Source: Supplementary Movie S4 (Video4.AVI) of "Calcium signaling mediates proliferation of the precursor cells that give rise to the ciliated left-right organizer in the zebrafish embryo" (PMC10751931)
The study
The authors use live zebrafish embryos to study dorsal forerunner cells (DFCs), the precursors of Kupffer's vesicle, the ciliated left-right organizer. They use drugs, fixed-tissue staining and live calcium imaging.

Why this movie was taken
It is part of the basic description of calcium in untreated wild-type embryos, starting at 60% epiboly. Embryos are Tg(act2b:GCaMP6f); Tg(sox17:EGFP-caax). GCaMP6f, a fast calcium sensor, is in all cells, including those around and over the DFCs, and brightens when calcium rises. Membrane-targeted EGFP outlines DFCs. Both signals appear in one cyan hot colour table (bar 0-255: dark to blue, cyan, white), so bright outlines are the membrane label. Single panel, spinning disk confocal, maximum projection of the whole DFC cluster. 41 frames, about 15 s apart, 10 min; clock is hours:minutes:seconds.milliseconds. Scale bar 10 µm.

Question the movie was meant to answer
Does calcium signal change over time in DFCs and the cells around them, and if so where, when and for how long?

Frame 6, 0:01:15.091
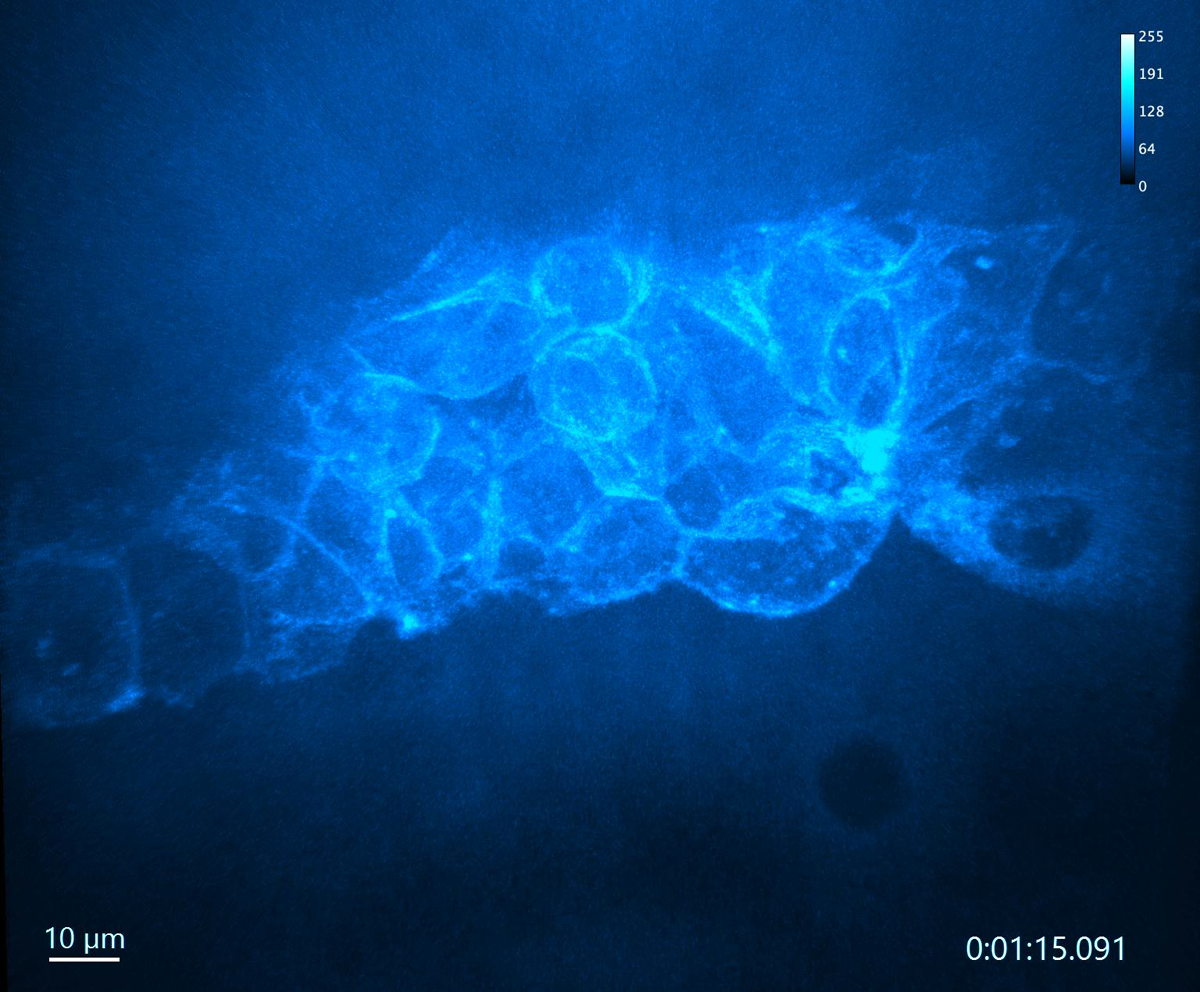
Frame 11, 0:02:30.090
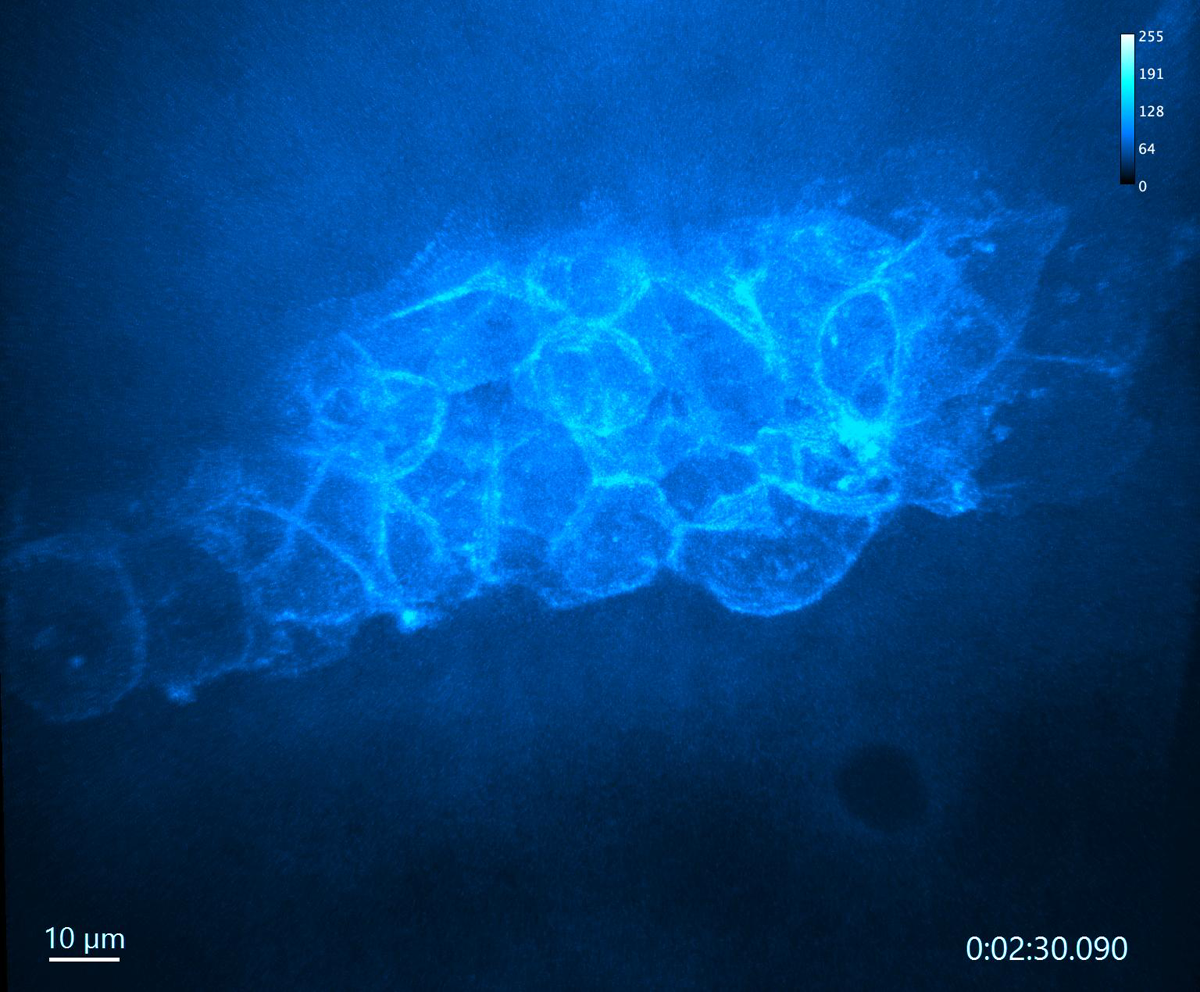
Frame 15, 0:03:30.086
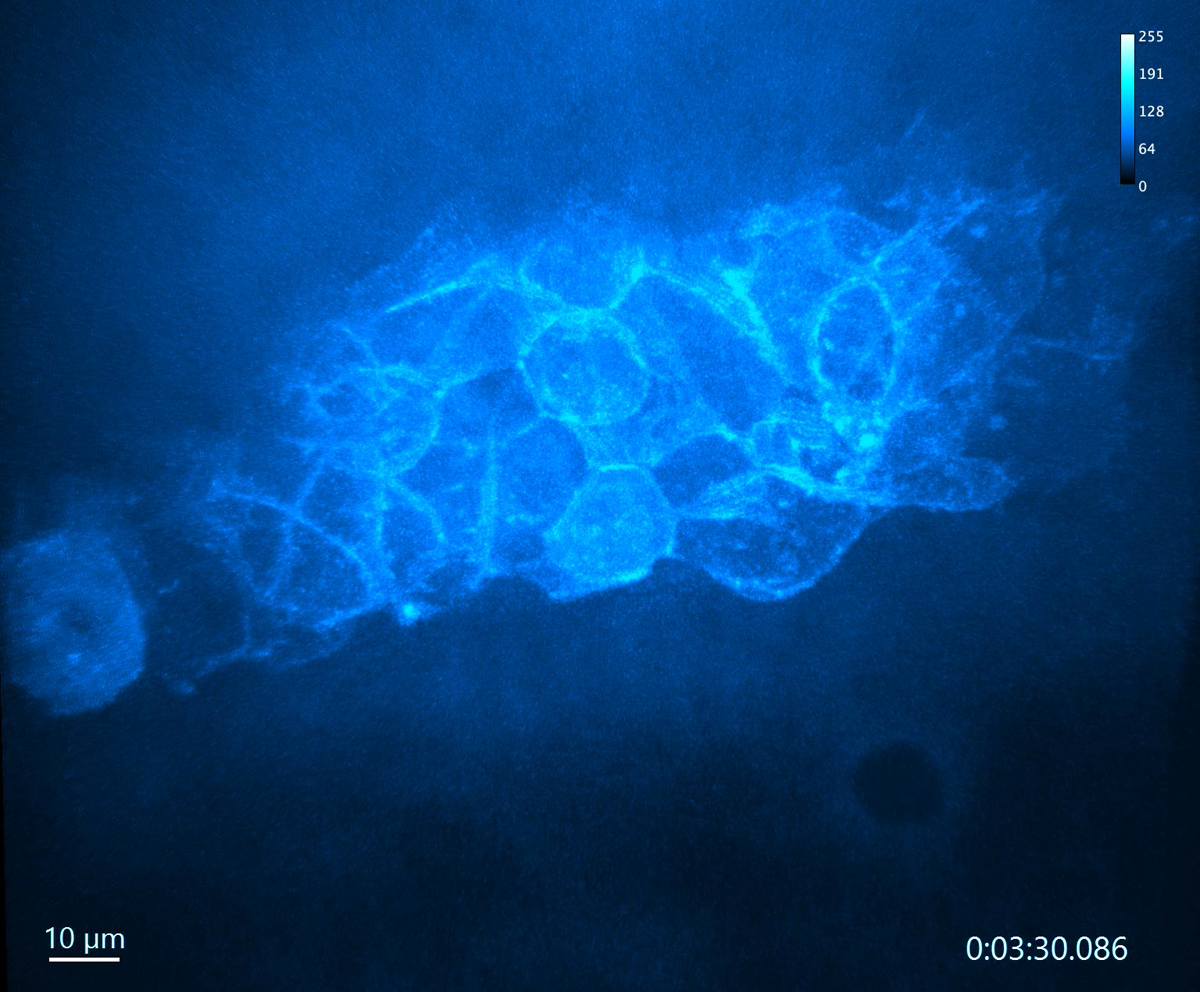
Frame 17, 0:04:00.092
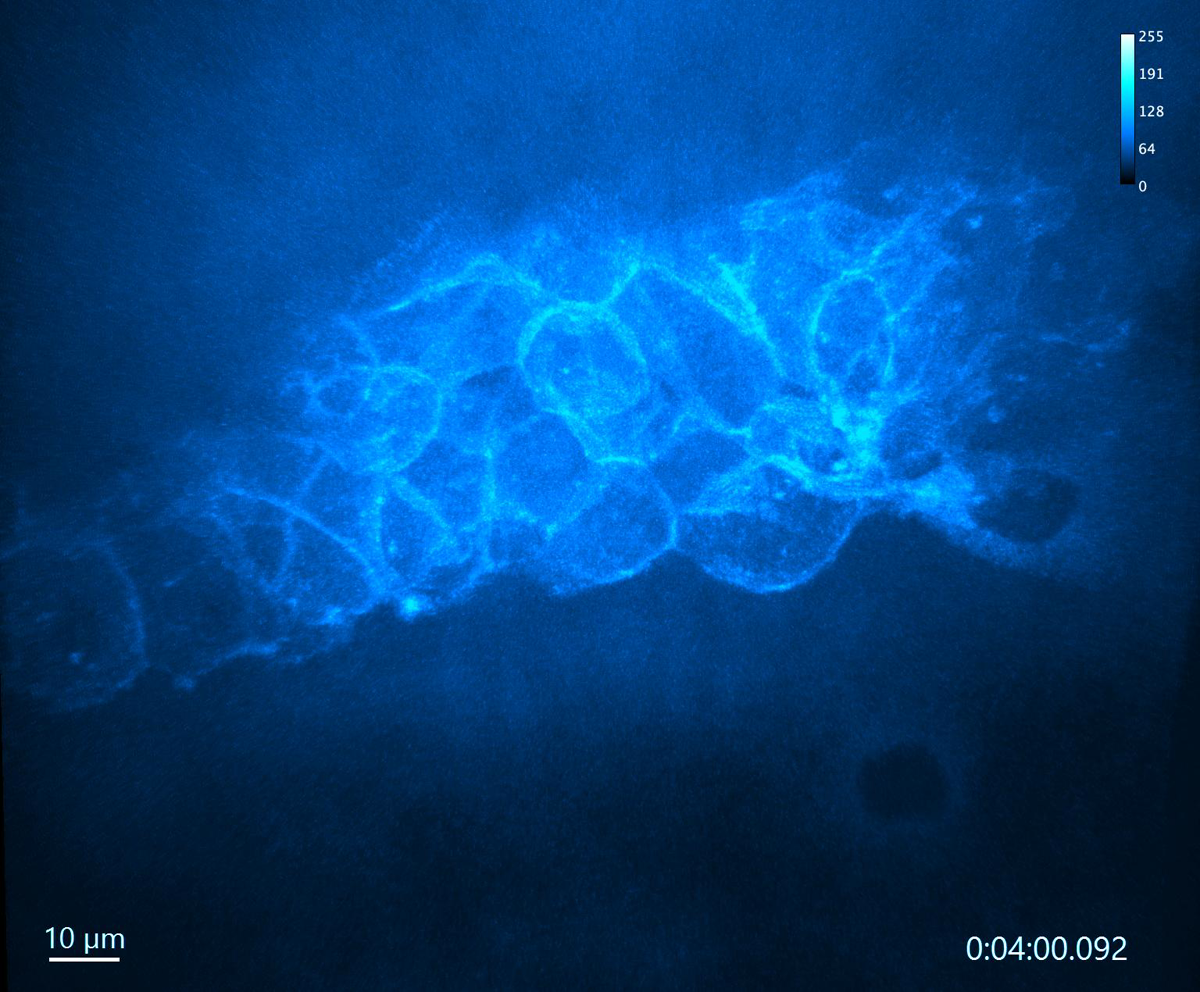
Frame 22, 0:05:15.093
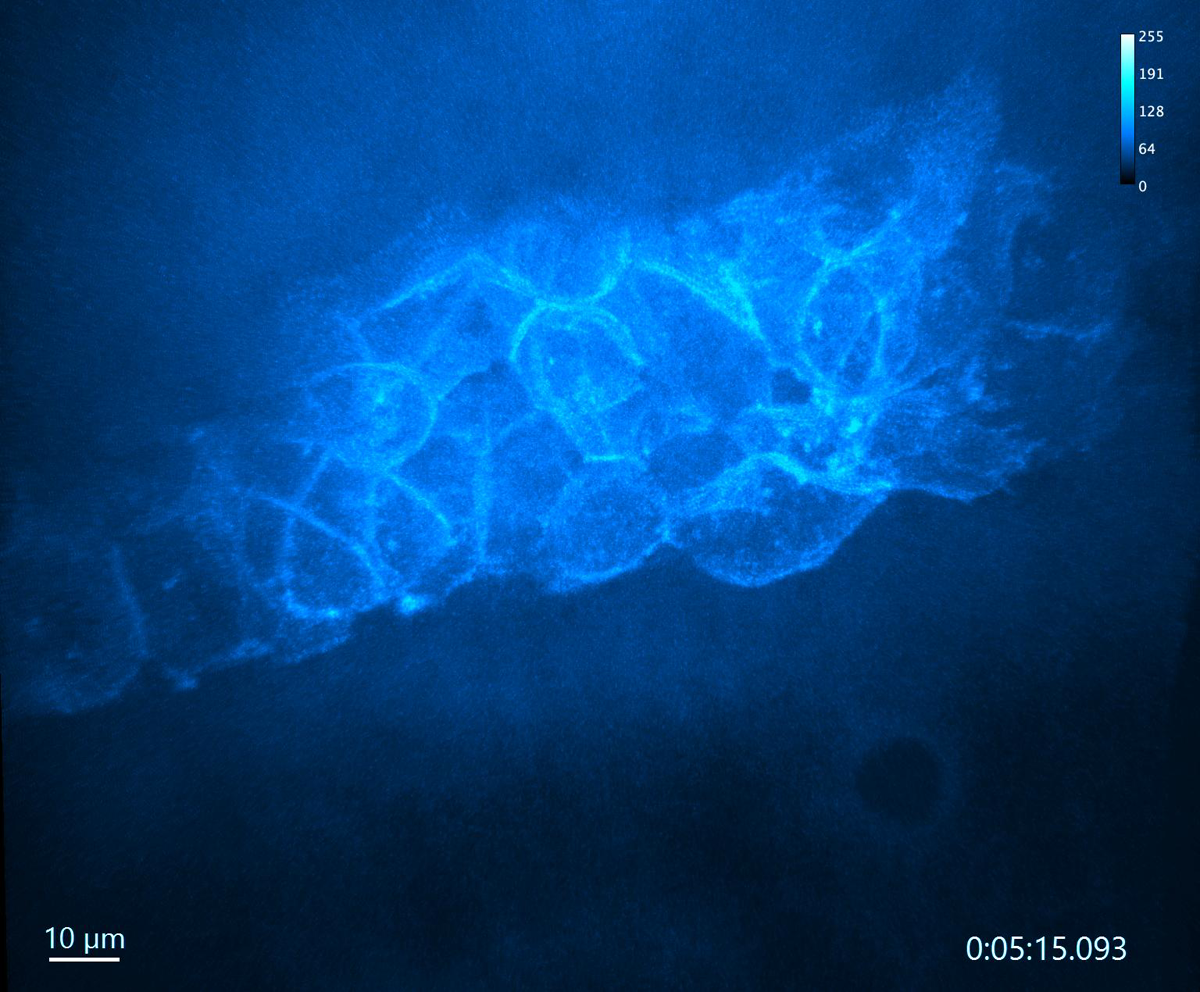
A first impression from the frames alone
A DFC lobe becomes indistinct at each of three flank calcium surges and returns by the next frame. Seen: the flank territory around a dark oval fires at 1:15, 4:00 and 4:45. In each of those frames the fringed DFC lobe at the contact is reduced or unclear, and the lit territory meets the leading DFC at a tapered vertex. The lobe is back at 1:30, 4:15 and 5:00. At 4:00 and 4:45 its former area looks darker, which argues against simple masking, because a maximum projection keeps bright membrane. The match is clearest at 4:00 and 4:45 and weaker at 1:15. Inference: calcium-triggered contraction of the neighbouring cell, or contact-driven lobe withdrawal, could couple calcium to reversible DFC protrusion. The summary's statement that no shape link emerges may be too broad for this site. A brief focus or depth shift remains possible.

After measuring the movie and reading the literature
Bright neighbouring cell hides an unmoved cell lobe
In a flattened movie of one fish embryo, a cell's lobe seems to vanish each time the cell beside it flashes with calcium, but in two of the three flashes the lobe's tip can be seen in place through the flashing cell's dark nucleus, so the flash is most likely hiding the lobe rather than making it pull back.

What cannot be tested comes first. There are no z-stacks and no separate colours, so the base of the lobe under bright cytosol cannot be seen, and one of the three surges (frame 6) has no useful view of the lobe. All of this is one lobe in one embryo.

The finding claims that a lobe of a dorsal forerunner cell withdraws at each flank calcium surge. The surges are real in 3 of 3: about 35 units rising to 52-56, one frame each. The lobe outline is hard to read in those frames and readable in the next.

In 2 of 2 testable surges the tip has not withdrawn. The flank cell's nucleus stays dark, and in frames 17 and 20 that window covers the lobe tip. The tip reads 60 and 59 units, against 54-57 in the frames before and after and 43 and 37 in bare nucleus. Its edge stays within the run of 1010-1016.5 px for frames 16-21. A displacement fit gives 0, -2, 0 and -8 px of withdrawal, where negative means no retreat; the same fit recovers synthetic withdrawals of 20 and 40 px. A control on a naturally shorter lobe failed.

Masking explains the look. Cytosol at 80-120 units covers a lobe at 55-75, and laying the frame-6 lit layer over an unchanged lobe gives pictures close to frames 17 and 20, tapered vertex included. The match is by eye; real frame 17 shows less lobe inside the oval, and a notch that the simulation lacks.

The first reader's darker area does not single out the surges. Frame 17 is darker than frame 16 in 19% of the lobe box, which goes against me, but in only 4.5% relative to frame 18, and quiet frames reach 43-51% against a neighbour.

In the DMSO movie a lit cell hides outlines at frame 29, and one tested neighbour surge, at frame 24, left the adjacent DFC unchanged. The SERCA-inhibitor movies have no detected transients and cannot test it.

The paper reports flux in cells beside and over DFCs and no gross shape change in firing DFCs; Figures 6, 7, S3 and S4 show timing and position only. The nearest shape result is contact-driven retraction of DFC protrusions through Eph/ephrin (PMC4958335), without calcium.

Seen: surges, lost outline, tip in place. Inferred: masking, about 92%. Untested: the lobe base, and the lit cell's depth and identity.

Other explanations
1. Calcium-triggered contraction or lobe withdrawal (about 3% for the whole lobe). For: coincidence in 3 of 3 surges, which masking also predicts. Against: tip in place in 2 of 2 testable surges; in 1 of 1 Movie 5 event a firing neighbour with a tapered process pointing at a DFC left that DFC unchanged (r 0.86-0.87, quiet 0.85-0.87).
2. Small change of the lobe base under bright cytosol, tip fixed (about 3%). For: the notch and the 19.0% drop from frame 16 to 17. Against: drop is only 4.5% relative to frame 18, and larger frame-to-frame drops occur in quiet frames. Not excluded.
3. Focus or depth shift (about 2%). Against: whole-cluster projection, steady background, upper-lobe match 0.44-0.69 against 0.43-0.63 in quiet frames.
4. Splicing or display scaling: no duplicate frames, smooth background.

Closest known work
Nearest: PMC10751931 (opened), same movie; flux in cells around and over DFCs reported, this lobe not treated. PMC4958335 (passages opened): DFC lamellipodium-like, bleb-like and fine protrusions touch neighbours and are bounced back through Eph/ephrin and RhoA; the passages show contact-driven retraction, without calcium. PMC8460252 (passages opened): DFC protrusions enriched at lateral and animal edges, apical attachments to EVL and YSL; no calcium signalling in those passages. Chen et al. 2017 (GCaMP6s in EVL and DFCs) known only through the source paper. What is left as new: nothing biological; only the note that this projection can hide a DFC lobe.

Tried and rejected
Difference maps for loss of lobe signal: none specific to surges. Lobe-area segmentation not used, because membrane and calcium share one colour. Tip correlation was first run with lags reaching the search limit and again with lags up to 3 px, still often at the limit (events 0.92-0.96, quiet 0.89-0.97); supportive only. Natural positive control on frames 9-12 failed. First edge script returned no output, rerun in checks.

